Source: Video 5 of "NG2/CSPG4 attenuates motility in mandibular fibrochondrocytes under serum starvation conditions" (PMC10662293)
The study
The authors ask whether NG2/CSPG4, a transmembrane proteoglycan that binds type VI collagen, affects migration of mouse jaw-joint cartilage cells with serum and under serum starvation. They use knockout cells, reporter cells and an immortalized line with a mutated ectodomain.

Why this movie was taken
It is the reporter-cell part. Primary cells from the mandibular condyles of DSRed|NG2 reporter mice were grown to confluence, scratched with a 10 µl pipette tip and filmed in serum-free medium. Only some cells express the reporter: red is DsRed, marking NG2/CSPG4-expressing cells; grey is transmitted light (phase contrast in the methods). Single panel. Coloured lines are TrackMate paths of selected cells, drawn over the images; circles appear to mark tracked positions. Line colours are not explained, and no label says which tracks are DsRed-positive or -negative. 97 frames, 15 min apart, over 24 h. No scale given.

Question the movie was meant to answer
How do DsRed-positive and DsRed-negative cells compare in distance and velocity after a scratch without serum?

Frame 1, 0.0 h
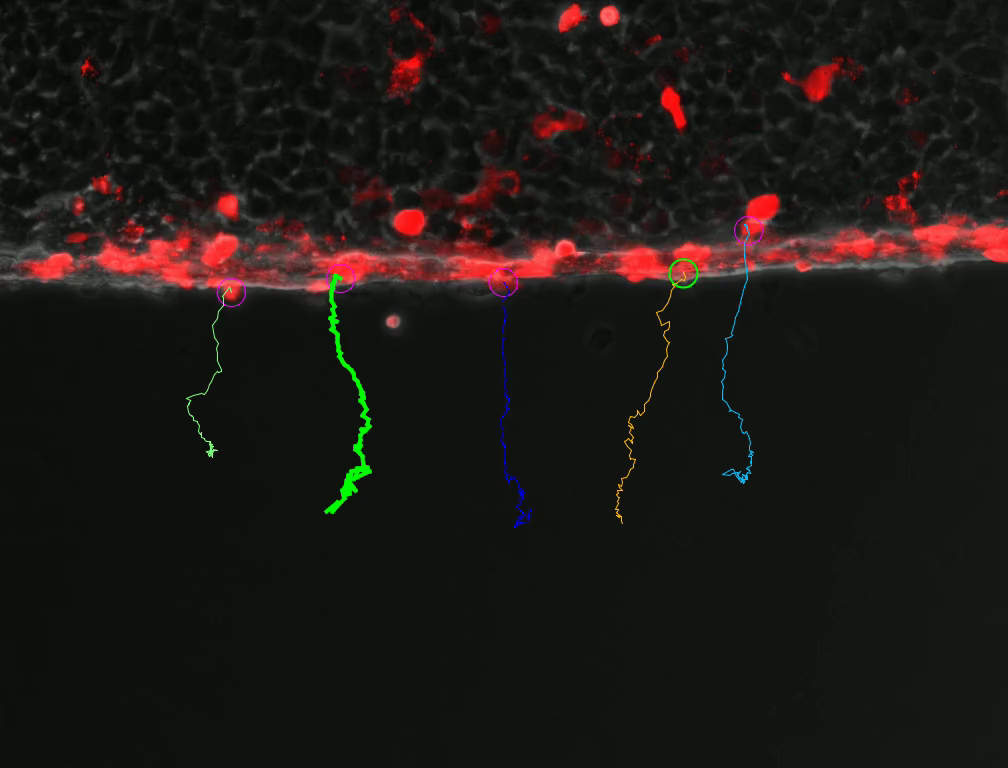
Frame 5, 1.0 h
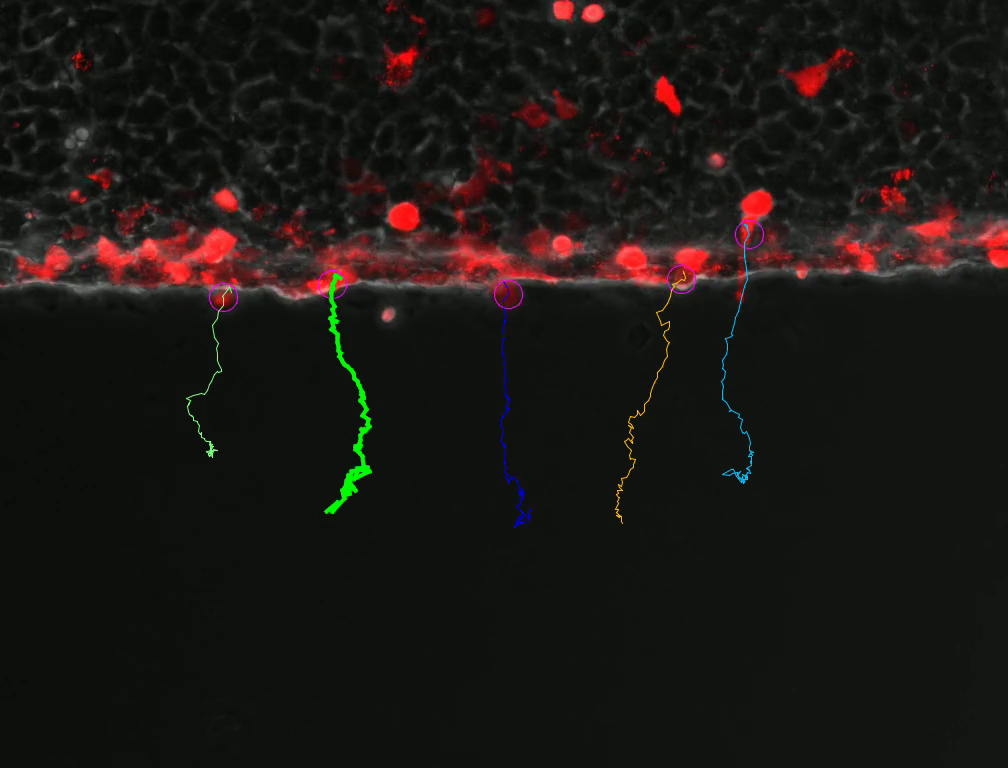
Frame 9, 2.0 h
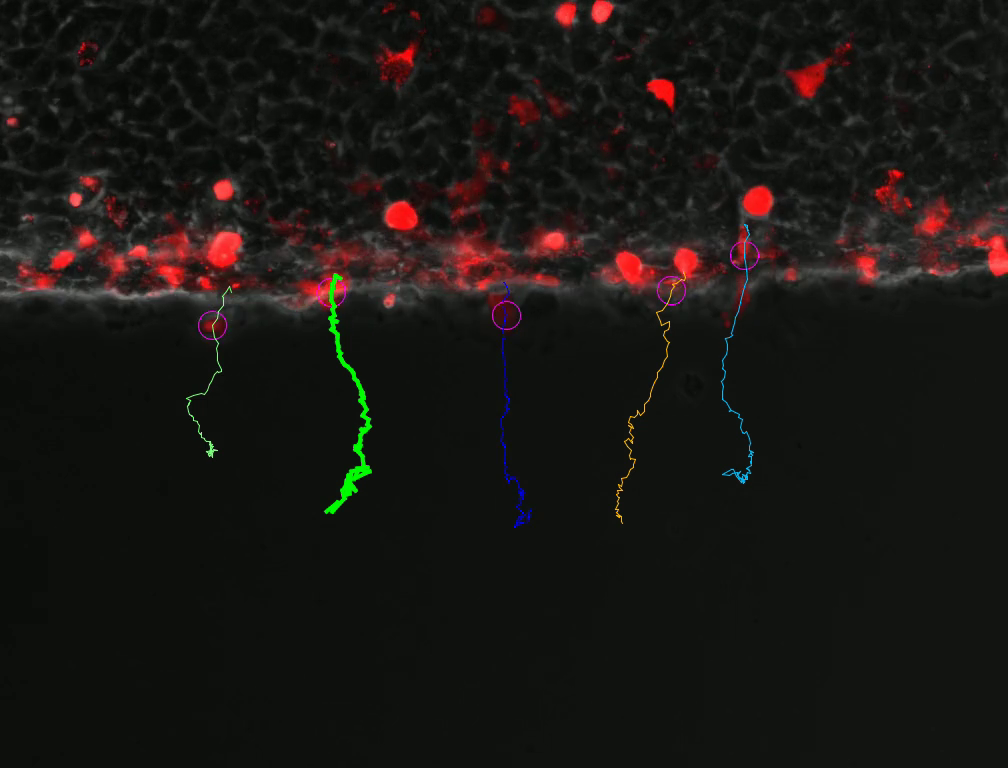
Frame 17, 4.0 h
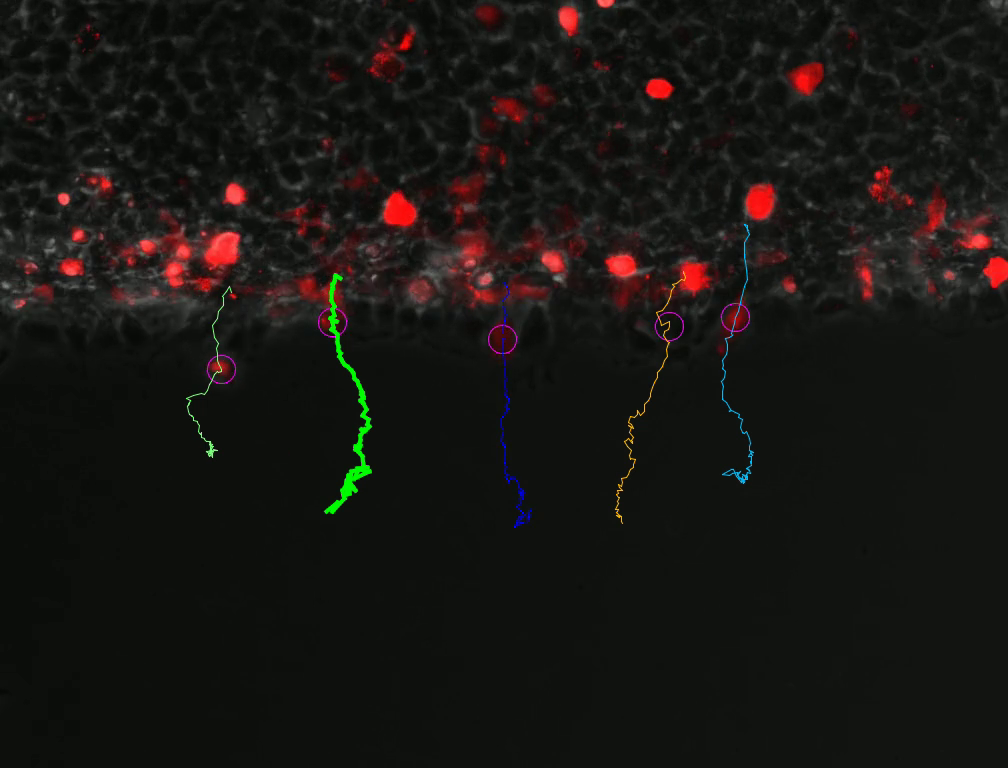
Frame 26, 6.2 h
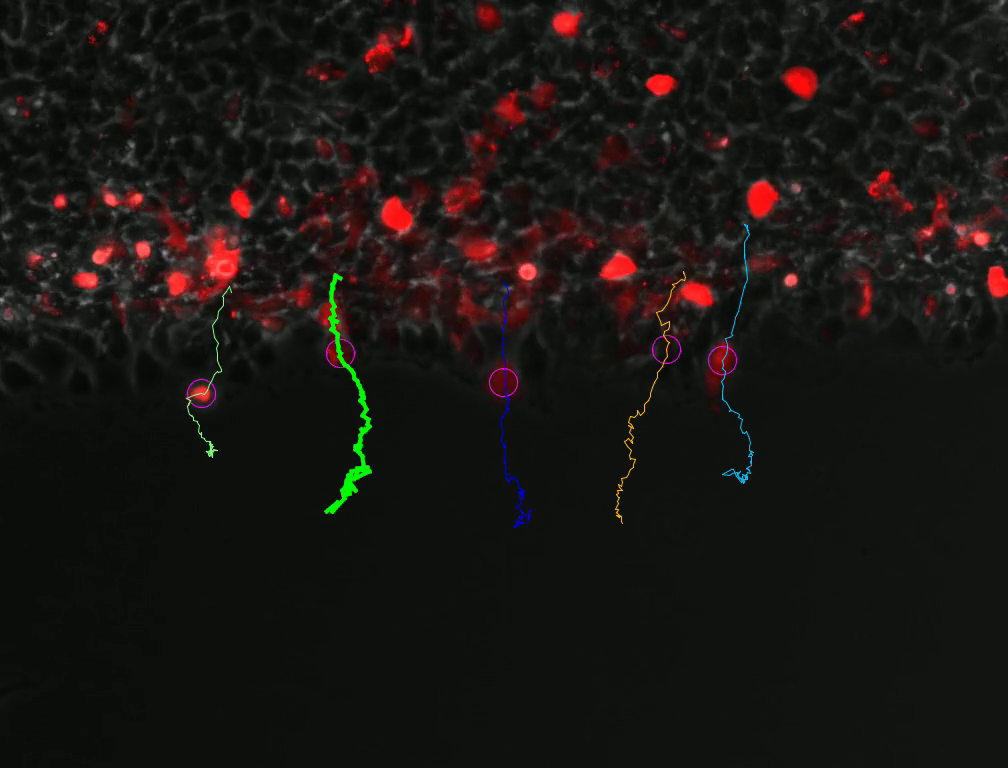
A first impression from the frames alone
The brightest reporter cells act as fixed islands while nearby cells migrate away. Seen: these two cells end close to where they began, although they change shape. The rightmost tracked cell starts almost beside one of them and travels several cell diameters into the gap. Dimmer reporter cells in the central rim also spread forward. Inference: bright and dim cells may be distinct populations, such as strongly anchored NG2-high cells and motile NG2-low cells, or the bright cells may lie outside the moving layer. A bright reporter cell nearer the middle track does move forward, so brightness alone does not decide it; depth from the front may. A binary positive/negative comparison could hide an effect of expression level.

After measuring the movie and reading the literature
Bright cells stay put, like their unlabelled neighbours
Two very bright reporter cells just behind a scratch barely move in 24 hours, but the unlabelled cells beside them at the same depth do not advance either, so these two cells give no sign that brightness holds a cell back.

What cannot be tested comes first: the movie has no NG2 stain, no z-position and no adhesion or lineage marker, so it cannot say why a bright cell stays. It can say whether bright cells stay while comparable cells leave.

The two cells the first reader picked do stay. Over 24 h cell A shifts 6 px and cell B 13 px, both slightly away from the gap, while changing shape. The cyan-tracked cell, starting almost against B, travels 244 px.

The contrast with their neighbours fails. Red-negative texture beside A and B, at the same depth, moves 15 and 26 px backward, so 2 of 2 named cells move no less forward than their surroundings. Raw kymographs show this by eye. The flow method finds movers, though it recovers only 54-81% of their displacement. Over all nine cleanly followed bright cells, 3 lag their neighbours by more than 10 px, 2 are level and 4 are ahead (median +8.7 px, p=0.82), and the difference does not follow brightness.

The likelier account is position. Motion in this field changes sign near y=250, with rows behind it drifting back and rows ahead advancing. Two bright cells that began nearer the margin advanced 64 and 71 px. In the knockout movie the deepest upper rows are still while the front advances, so still rows do not require NG2. This is correlation in one field: depth predicts displacement over nine cells (rho 0.78, p=0.013) but not within the six near the margin (rho 0.54, p=0.27).

Several measurements pull the other way. Bright cell (641,264) lags by 59 px, nearly all before frame 25. At y 240-270 bright pixels move -10 px against +4 px for negative ones, and red pixels are also slower at y 300-340. In six near-margin cells displacement against brightness is rho -0.71, p=0.11. These leave room for a modest drag on some bright cells near the rim, where folding and saturation make matching poorest. They do not make A and B islands.

The paper plots only positive against negative cells; its Figure 6 shows untracked bright cells in the rim, and its Discussion already proposes heterogeneous fate or NG2-low migrating cells. Sheet retraction and depth-dependent motion behind a wound are known in epithelium (PMC3167843). What remains is a caution to match positive and negative cells for starting depth, so I score it low.

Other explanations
1) Strong anchoring of NG2-high cells, about 10%. For: knockout and ectodomain data; lag of (641,264) and of bright pixels at y 240-270. Against: A and B do not lag red-negative neighbours; 6 of 9 bright cells do not lag by more than 10 px; residual does not follow brightness. DsRed reports promoter activity, not surface NG2.
2) Bright cells outside the moving layer (on top, dying, unusual), about 10%, untested without z. For: large, smooth, lobed. Against: no phase-bright halo, and the layer at their depth is itself not advancing.
3) Stage drift or tracking error, under 2%: the front moves 160-260 px in the same frames.
4) Flow measurement blind to neighbour motion, about 3%: positive control recovered 54-81%, and raw kymographs agree.

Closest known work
Nearest opened: PMC3167843 (passages). Mammary epithelial sheet; after denudation the sheet retracts from the gap over more than 100 µm, and path straightness falls with distance from the edge, also in scratches. Same: retraction and depth dependence. Differs: epithelial cells, enzymatic wound for the retraction, no NG2. Left as new: only that a similar pattern shows in one fibrochondrocyte field and that two bright reporter cells follow it.
PMC10662293 (source, opened): binary reporter comparison and the NG2-low migrating-cell hypothesis; no depth matching.
PMC4600748 (passages): Stonin1 loss raises surface NG2 and increases directionality in fibroblasts, speed not consistently changed. Differs: random migration, no brightness classes.
PMC6329769 and PMC9850834: search openings only, not opened.

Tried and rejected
Automatic links for (228,205), (557,250), (177,274) and (219,251) were left out as identity-unsafe or short; two of these, (177,274) and (219,251), lagged their neighbours (+2 against +69 and -15 against -5 px) and two moved ahead. My earlier statement that brightness classes do not differ holds at y 200-240 only and is withdrawn for y 240-270 and 300-340. The first flow run returned nothing and was redone at half resolution; Video 4 flow first gave NaN and was redone. Flow in the empty gap was ignored. In Video 1 the deep bands of both sheets move the same way, so drift limits it.

